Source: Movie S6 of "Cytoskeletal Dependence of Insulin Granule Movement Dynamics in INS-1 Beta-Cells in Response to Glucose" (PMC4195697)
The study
The authors film single insulin granules close to the plasma membrane of cultured INS-1 pancreatic beta-cells, before and after raising glucose, and use drugs that disrupt or stabilise microtubules or actin to test what each cytoskeleton does in granule movement.

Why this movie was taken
It belongs to the microtubule-disruption experiment. Cells express proinsulin-eGFP, which labels insulin granules (bright spots on a dark, greyscale image), and were treated with nocodazole, a drug that depolymerises microtubules (normally 3 µM, 30 min before imaging and kept on during stimulation). Live TIRF imaging shows only about the 150 nm nearest the membrane. Left panel, labelled Low Glucose: basal, 2.8 mM glucose. Right panel, labelled High Glucose: 20 mM glucose, imaged 3 to 20 min after addition. It is not stated whether the two panels show the same cell. Imaged at 19 frames per second, played back at 5x real time; no clock or scale bar is given.

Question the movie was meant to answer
How do insulin granules near the membrane move in nocodazole-treated cells, in low and in high glucose?

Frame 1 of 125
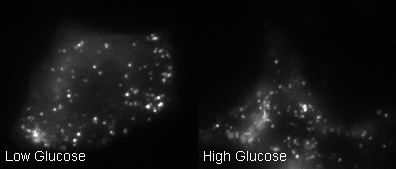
Beta-cells store insulin in dense-core granules, and proinsulin-eGFP packed into them marks each granule in these INS-1 cells as a bright spot once it lies within about 150 nm of the plasma membrane. In beta-cells generally, kinesin and dynein carry granules on microtubules over micrometres, while cortical actin and tethering or docking proteins hold them near the membrane. Glucose metabolism raises ATP, closes KATP channels and lets in calcium, which triggers fusion; it also mobilises replacement granules. Nocodazole should have removed most of the microtubule tracks, so the test is what movement is left, and whether glucose can still increase it.

At this moment both cells keep a population of granules at the membrane. In low glucose, single granules are scattered across the broad footprint, with groups near the cell edges, so losing microtubules has not emptied the cortex. The high-glucose cell also has many separate granules, some tightly grouped, plus a diffuse band that is probably crowded or deeper granules, or proinsulin still in the ER or Golgi. The panels may show different cells, so differences in shape or granule number cannot be credited to glucose. One frame cannot tell tethered granules from mobile ones; the following frames must.

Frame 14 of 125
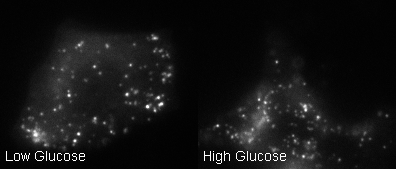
Most granules in the low-glucose cell are held in place. Nearly every granule, alone or grouped at the cell edge, keeps its position and neighbours, apart from slight jitter and one faint granule smearing out near the lower margin. With microtubules presumably depolymerised, that fits tethering or caging by cortical actin and docking proteins.

The high-glucose cell is more restless, but locally. Along the diffuse band, granules shift by about a granule spacing, close up and separate. One at the band's upper end brightens and stays bright, and blurred patches at its lower end resolve into discrete granules, probably by moving closer to the membrane, although the membrane settling toward the glass would look similar. The brightest cluster to the right hardly moves, and no granule makes a clear long, directed run. Constrained diffusion or actin-based motion could explain these short steps. The lasting brightening lacks the flash and loss expected of fusion, and the difference between panels cannot yet be credited to glucose.

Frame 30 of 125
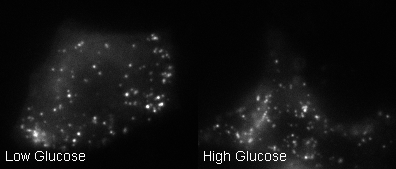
Granules in the high-glucose cell keep making short, local rearrangements, while the low-glucose granules remain confined, with nearly all holding their positions. At the upper end of the diffuse band, granules that were spread in an arc draw closer together, the outermost moving inward by roughly a granule spacing. Mid-band, several sharpen into a row. Near the lower end, one granule slides by about its own width against its neighbour, and the two then show as a single elongated body that turns and stays together, so loosely held granules can meet without a long run. The row suggests a linear support, perhaps an actin bundle or a nocodazole-resistant microtubule, though granules packed along a membrane fold would look the same, and none travels its length.

The upper granule becomes elongated as a hazy neighbour closes on it, and brightens further before dimming only part of the way back; it ends still brighter than when the interval began. It is probably overlapping that neighbour and shifting in depth, because there is no spreading flash and no loss, which argues against full fusion. The tight cluster to its right stays anchored, so mobility differs by region even within this cell.

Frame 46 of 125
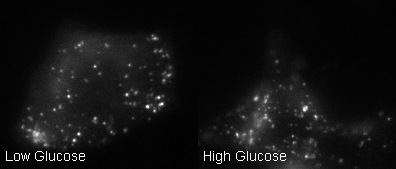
A granule near the left margin of the high-glucose cell probably fuses with the plasma membrane. It had stayed in one place since the movie began; now it flares to about twice its previous brightness for three frames, collapses over the next two, and leaves no detectable spot, while its neighbours keep theirs. In fusing granules, the acidic lumen is neutralised, which brightens eGFP two- to threefold, before the cargo escapes [PMC4474633], and the flare here is of that size. No spreading cloud is resolved, so a quick move toward and then away from the membrane is not excluded, though the lack of sideways movement beforehand makes it less likely. If it is fusion, a granule already resident at the membrane can be released without a long approach run, despite nocodazole.

Elsewhere granules still only shuffle locally. The mid-band row breaks up and leaves a tight group at its upper end, so any linear support there was short-lived or its granules were loosely held. The upper granule that had dimmed brightens again and rounds up, favouring depth changes or overlap with a neighbour. Low-glucose granules stay confined, with no comparable flare and loss.

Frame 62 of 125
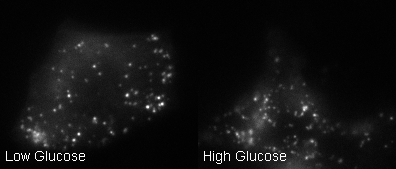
Granules in the high-glucose cell keep repositioning without travelling far. Beneath the bright cluster that has stayed anchored, several dim granules already lay in a loose curve; now the innermost one brightens and moves up against the cluster, so the curve reads as a short chain joined to it. The cluster barely shifts, so loosely held granules sit right beside firmly held ones. The curve could follow cortical actin or the edge of an organelle, or could be a chance alignment of granules diffusing within small cages. A surviving microtubule is possible, but no granule runs along the chain. Near the tip of the cell's lateral process, a granule creeps outward by nearly its own width, far slower than a motor-driven run would look beside it.

The upper granule shrinks and dims again, gradually and without a flare, as the haze beside it separates. This repeated waxing and waning fits small movements in depth and overlap better than release. The mid-band group also loosens slightly, again without directed transport.

Low-glucose granules keep nearly the same arrangement, still consistent with tethering. Neither cell shows another convincing flare and loss, so the single probable fusion says little about release rate.

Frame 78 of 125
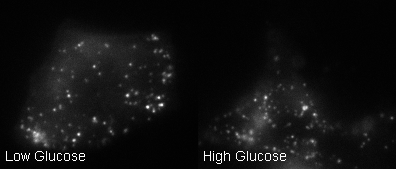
Granules in both cells remain confined, and the high-glucose cell still shows small repositioning rather than transport. The short chain below its anchored bright cluster persists, but its outer granules dim and what remains forms a shorter, straighter tail against the cluster. That persistence makes a purely chance alignment less likely and favours a shared support or tethering, perhaps cortical actin or a leftover microtubule. Still, no granule is seen running along it, so it gives no evidence of motor-driven traffic.

Along the diffuse band, one granule at the upper end alternates between compact and elongated, probably jittering within a small cage or overlapping a neighbour, while the one beside it fades gradually. Granules at the band's lower end also dim together without flaring, which fits bleaching or a slight change in membrane distance better than simultaneous release.

Low-glucose granules keep essentially the same arrangement. Neither cell shows another convincing fusion, so near-membrane retention continues to dominate despite nocodazole.

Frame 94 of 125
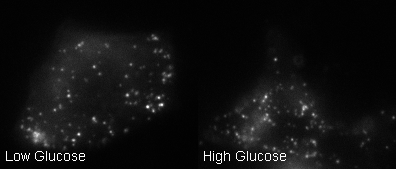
Granules in the high-glucose cell are probably shifting in depth as much as sideways, still with no long-range transport. In the narrow extension above the cell body, one granule that was sharp early in the movie and had since blurred and dimmed now sharpens and brightens again, almost in place, and stays bright to the end of this interval. It has probably swung away from the membrane and back while remaining attached near the same site, which looks more like a loose tether than the first arrival of a new granule; a local rise and fall of the membrane itself would look similar.

The opposite happens at the lower end of the diffuse band, where clustered granules fade over many frames into a haze and leave one discrete granule visible. Gradual loss without flares fits retreat from the membrane or bleaching better than fusion. The cluster I called firmly anchored also dims and loosens, though it keeps its place and tail, so its granules are held less rigidly than I suggested. At the band's upper end, a neighbour draws up beneath the bright granule by less than a granule spacing.

Low-glucose granules remain confined.

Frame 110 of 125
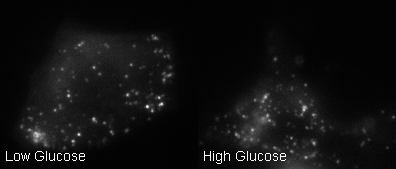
Granules in the low-glucose cell stay held at the membrane. Close pairs keep their spacing and single granules only jitter, while the crowded patch at the lower left edge flickers internally without dispersing. Such stable neighbour relationships fit tethering or tight cortical caging better than free diffusion, which would have separated the pairs.

In the high-glucose cell, the granule in the narrow extension dims and softens again while keeping its position. This second fading at one site supports a loosely attached granule still moving in depth rather than one that has docked firmly. It shows no flare and remains visible, which argues against full fusion. Several granules around the upper edge of the cell body and the diffuse band also soften, so a small shift in focus or membrane distance may contribute. The bright cluster on the right keeps its place and tail, and no granule makes a directed run.

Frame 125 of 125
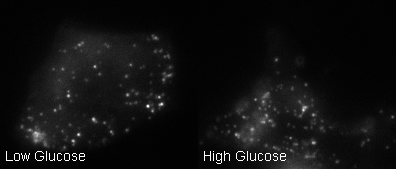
Granules along the diffuse band of the high-glucose cell are still only shuffling locally. In mid-band, a hazy patch brightens and then resolves into a discrete granule slightly lower down, which softens and widens sideways by the end. It was probably moving in depth or jostling with a neighbour. The upper granule stretches into a dim, slanted streak that persists and at times breaks up into separate spots, so it is more likely two or more granules drawing apart than one blurred by motion. Neither flares and vanishes, so I see no new fusion. The bright cluster keeps its place and tail, and low-glucose granules keep their arrangement.

Across the movie, nocodazole-treated cells retain granules near the membrane, but none makes a clear directed run at either glucose level. Over 40 frames a typical low-glucose granule wanders about a fifth of its own width and a high-glucose granule about half. Low-glucose motion is probably tethered or caged; high-glucose granules spread almost as free diffusers would, but slowly, so their cages are looser or larger. Cortical actin may shape both. High glucose accompanies this restlessness and one probable fusion, but with possibly different cells and no untreated control here, neither a glucose effect nor the microtubules' contribution can be measured.

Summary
Beta-cells hold insulin granules near the plasma membrane through docking proteins and cortical actin, while microtubules normally carry granules over longer distances. In this movie, nocodazole-treated cells keep a well-populated cortex throughout. With no clock, and playback possibly skipping frames, I give frame numbers rather than seconds.

Low-glucose granules are confined from frame 1 to 125: most keep their positions and neighbours, with jitter and intensity changes. High-glucose granules rearrange more. Those along the diffuse band draw together and form a row by frame 30, which breaks up by frame 46. A granule at the left margin, immobile since frame 1, doubles in brightness at frames 31–33 and is gone by frame 35, probably by fusing. Below the bright cluster, a loose curve of granules closes up against it by frame 62 and persists as a tail. Others brighten and dim in place, probably by moving in depth; one in the narrow extension is sharp early, blurs by frame 78, and is sharp again by frame 94.

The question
The movie answers this partly. Low-glucose granules mostly jitter in place, a typical one wandering about a fifth of its own width over 40 frames. High-glucose granules make short lateral shifts, about half a width over 40 frames, plus probable depth changes, and one probably fuses. I saw no fast, directed run in either condition. That fits loss of microtubule transport, but weakly: the paper's untreated movie (S1) shows only a few candidate straight runs, none clear on inspection, over a similar span. In other INS-1-type work nocodazole suppressed granule movement [PMC10731264], yet in islets it increased glucose-stimulated secretion [PMC8635970], so release without long runs is not surprising.

The panels may show different cells, there is no untreated control within this movie, and microtubule loss is not shown. Greater restlessness in high glucose therefore cannot be credited to glucose, and nocodazole's effect cannot be measured. Tracking many cells would be needed.

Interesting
First, a granule near the end of the high-glucose cell's lateral process creeps outward by about two granule widths between frames 1 and 61, then nearly stops. It can be followed continuously, and its neighbour moves the same way by about half as much, while granules nearer the base of the process do not. Extension or sliding of the process tip is therefore a strong candidate, with slow actin-based transport or a surviving microtubule as alternatives. I am confident of the creep, not its cause. Labelled tubulin, actin and membrane, plus latrunculin, would separate these.

Second, mobility differs within the high-glucose cell: the bright cluster keeps its place while band granules rearrange. Local actin or docking sites could differ. I am moderately confident of the difference, not its cause. Imaging actin and syntaxin-1A with granules would test this.

Third, a faint disc beside the narrow extension is visible by frame 14, fades and returns, and looks like a ring by frames 94–125. Its changing size and sharpness make a defocused granule most likely, with a swollen vesicle labelled at its rim as the alternative. Confidence is low; focus stacks and membrane or endosome markers would help.

